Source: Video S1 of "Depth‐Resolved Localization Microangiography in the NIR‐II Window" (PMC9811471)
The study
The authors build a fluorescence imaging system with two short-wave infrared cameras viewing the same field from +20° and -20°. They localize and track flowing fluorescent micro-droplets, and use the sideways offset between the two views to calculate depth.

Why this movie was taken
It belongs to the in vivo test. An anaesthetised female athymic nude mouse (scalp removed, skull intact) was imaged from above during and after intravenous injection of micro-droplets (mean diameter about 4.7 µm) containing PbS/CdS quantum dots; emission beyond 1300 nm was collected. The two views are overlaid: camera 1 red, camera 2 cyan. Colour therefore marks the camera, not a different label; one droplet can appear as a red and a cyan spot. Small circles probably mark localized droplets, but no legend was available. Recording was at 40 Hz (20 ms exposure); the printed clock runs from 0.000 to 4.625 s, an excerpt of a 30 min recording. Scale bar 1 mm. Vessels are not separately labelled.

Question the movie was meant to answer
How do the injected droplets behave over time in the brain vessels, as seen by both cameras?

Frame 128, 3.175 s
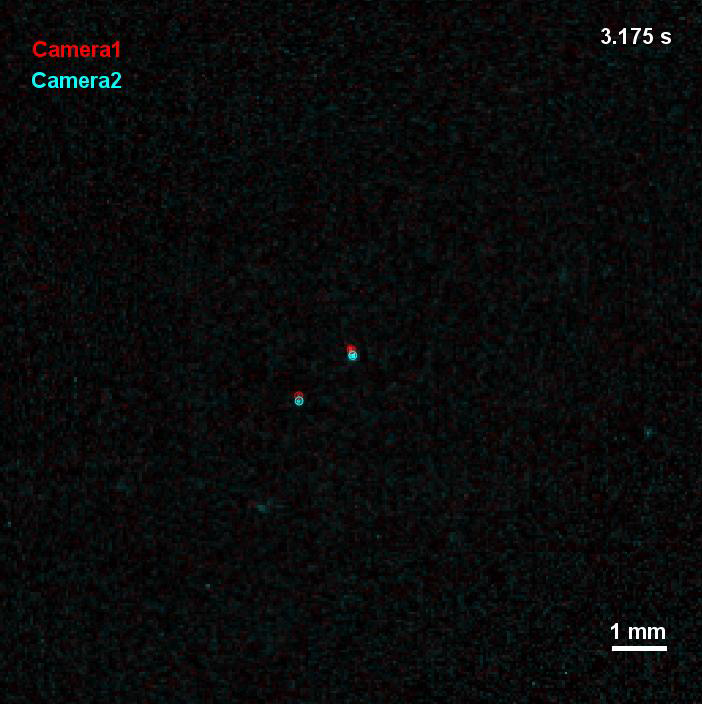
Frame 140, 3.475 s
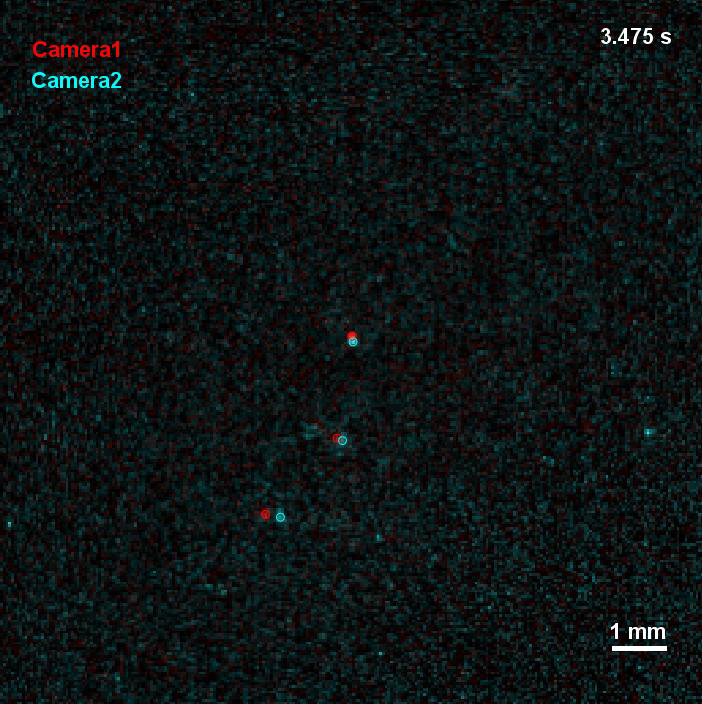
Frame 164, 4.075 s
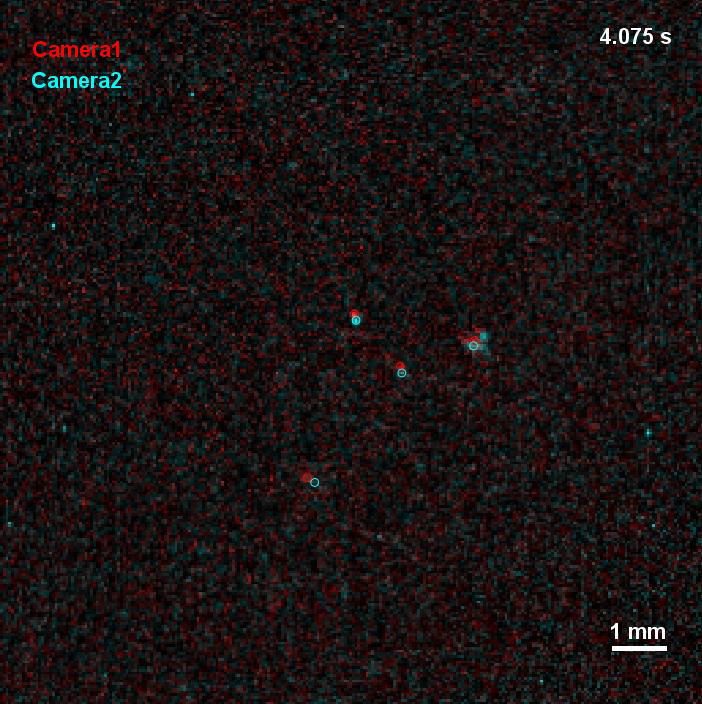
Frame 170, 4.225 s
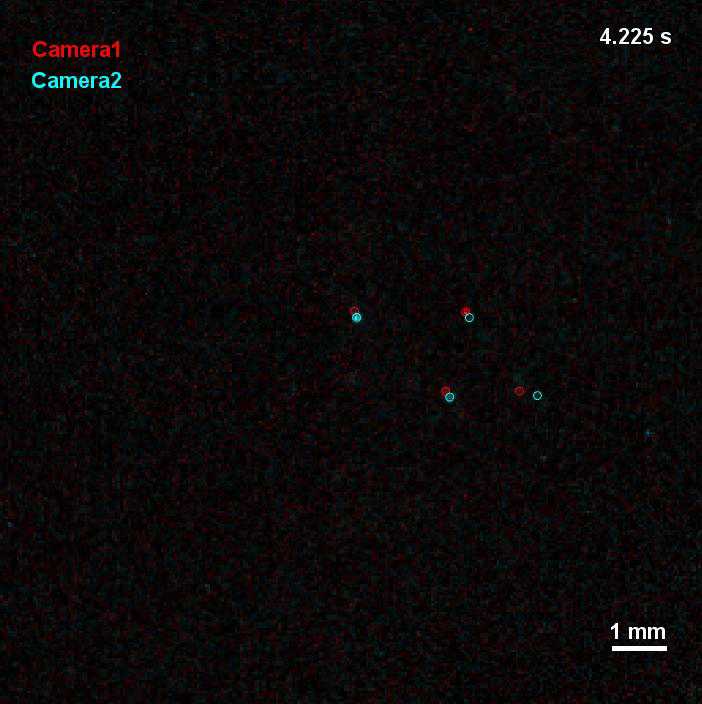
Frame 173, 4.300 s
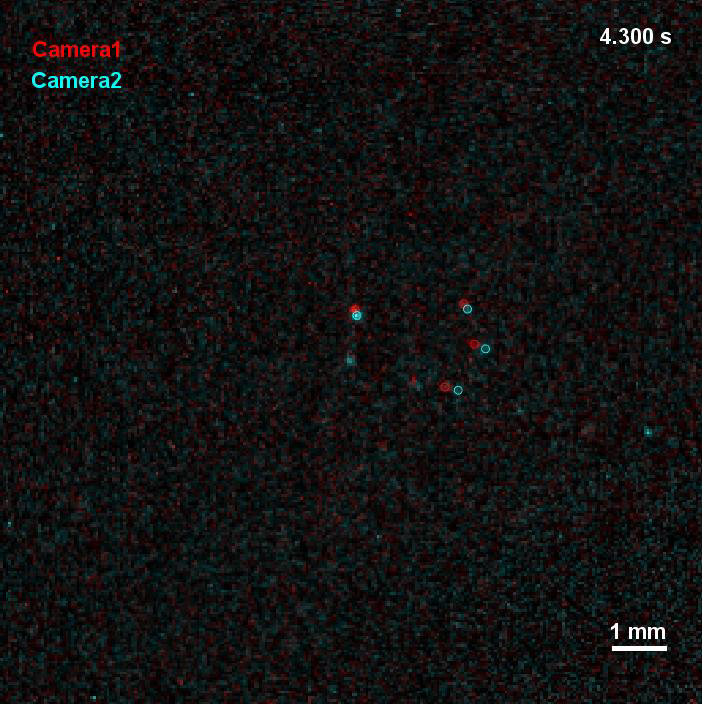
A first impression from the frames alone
The fixed camera 2 spot called a detector fault may be a droplet lodged at the lateral edge. Seen in frames: the spot is not evident at this site in the earlier sampled frames, is clear by frame 127, and then stays put to the end, about 1.5 s, with varying brightness. At frame 117 a very faint spot may lie about 0.3 mm away. The notes report one marked pair there with a 1 mm offset and dismissed it as a detector fault. That offset is close to what the dome trend predicts: extrapolating quadratically from about 0.47 mm at about 3.6 mm lateral gives roughly 1 mm at this distance (inference). A droplet arriving and stopping deep at the edge, with camera 1's view blocked or heavily scattered, would fit. If real, it is the only long-lasting arrest in the excerpt, and the notes say lasting blockage was not seen. A blinking camera pixel is the main competitor, since static bright pixels do occur in camera 2.

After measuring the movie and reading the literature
"Faulty pixel" is a droplet that stopped
One bright fixed spot at the edge of a mouse brain movie, once dismissed as a camera fault, is a fluorescent droplet that runs in, halts and stays put for at least 1.5 seconds until the clip ends, seen by both cameras; whether it is lodged or only pausing cannot be told.

What cannot be tested comes first: there are no dark frames, no raw frames and no recording after 4.625 s. Whether the droplet is lodged is therefore open. That it is a droplet, and that it stopped, is well supported, for one event in one mouse.

The spot dismissed as a detector fault is absent from camera 2 for the first 110 frames and persists from frame 124 to the end. In frames 115 to 119 a faint spot runs down the lateral edge at about 7.8 mm/s, slides about 0.1 mm toward the midline, and halts there. The stopped spot is broader than the movie's persistent specks. A pixel does not do this.

The claim that only camera 2 sees it is wrong. Camera 1 has a dim, broad partner 1.09 mm to the left. With the frame carrying drawn circles left out, it stands at z 15.6 after arrival, 5.2 just before, and 1.4 earlier. During the approach alone a partner with the same offset is present at p = 0.015, which is modest. Camera order and vertical offset match other pairs. The large offset suggests a deep site, but no other valid pair lies so far out, and the calibration varies with position.

After stopping, its speed is below about 8 um/s for at least 1.55 s in both views. The first reader took this as lodging. A search for other fixed spots speaks for caution: three other droplets slow sharply, one for about 0.6 s, and all three move on. Such fast-slow-fast paths are known from single microbubbles crossing brain capillaries, and most capillary stalls last under 8 s. This droplet stays longest, and it alone is still fixed when the clip ends, but a pause fits nearly as well as an arrest. Some measurements are weak: frame 120 is missing, the approach frames are mostly dimmer than the stopped mean, and there is no track before frame 115.

The paper says that no significant capillary arrest was observed and cites this movie. One event does not contradict 'significant'. Its Methods remove 'stacked' droplets, and the site is at or beyond the edge of its map. The same group found under 1% of similar droplets arrested by two-photon microscopy. What remains new is one halt caught live by both cameras.

The deciding test is the next minutes of the raw recording: does the droplet leave, and do later droplets still take that path?

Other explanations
1. Camera 2 hot or blinking pixel: about 1%. For: static specks exist; no dark frames to check. Against: track, width, simultaneous camera 1 partner.
2. Colour bleed or drawn circle producing the partner: under 1%. The partner remains with frame 124 removed, and bleed sits on the spot itself, 60 px away.
3. Pause during a normal capillary passage (fast, slow, fast): about 50%. For: three of three other slowing droplets in this clip resume; the central one leaves after about 0.6 s. Published single-bubble tracks have the same fast-slow-fast profile (PMC12799139). Most flow stalls last under 8 s (PMC10495839). Against: this droplet is below about 8 um/s for 1.5 s in both views, longer than the other three.
4. Still moving very slowly or along a view axis: about 3%. Against: both views fixed.
5. Unrelated track plus independent spot: about 1%.
6. Vessel in dura, skull edge or muscle rather than cortex: about 35%, independent of the above; cannot be separated at 4.3-5.4 mm from the midline.

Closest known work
Nearest: PMC10275987 (passages opened): same group, 5 um dichloromethane droplets in mouse brain; two-photon stacks show rare arrested droplets, below 1% of droplets. Same: droplet type and arrest. Left as new: one arrival and halt caught live, by two cameras through the skull, in a clip cited for the absence of significant arrest.
PMC12799139 (passages opened): dwell and stall of single microbubbles in brain capillaries, with fast-slow-fast paths. Same: one tracer's slowing used as a readout. Differs: ultrasound, bubbles. It also supports the pause rival.
PMC10495839 (passages opened): most capillary stalls under 8 s. Differs: flow stalls, no injected droplet.
PMC5919759 (passages opened): 4 um microspheres deliberately obstruct mouse cortical capillaries; 75-80% of capillaries stalled over 20 min recanalise within 24 h. Differs: rigid beads, hours.
PMC9797555 (passages opened): search words for arrest gave nothing relevant.

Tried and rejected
Detector fault: rejected. Blinking: mostly display scaling. My first wording that arrest at a narrow vessel was 80% likely: withdrawn, because three of three other slowing droplets in the clip move on again. 'Only one in the excerpt': now searched, and true only for spots still fixed at the end; droplets in weak or masked regions (label, clock, scale bar) could be missed. Dark ghost before arrival, to bound the total stay: -0.03 +/- 0.02, not used, because the background subtraction in the movie is unknown. Star of red lines in Figure 3a: no clear match. Track before frame 115: none convincing. Peak search of a check was dominated by scale-bar lettering; the automatic pairs beyond x 600 (n 5, median dy 0) are mostly colour bleed on the spot itself and do not support or refute the offset trend. The earlier 4.7 sigma approach partner included frames 121 and 123; replaced by a check. The first script of a check ran out of memory after its first test.

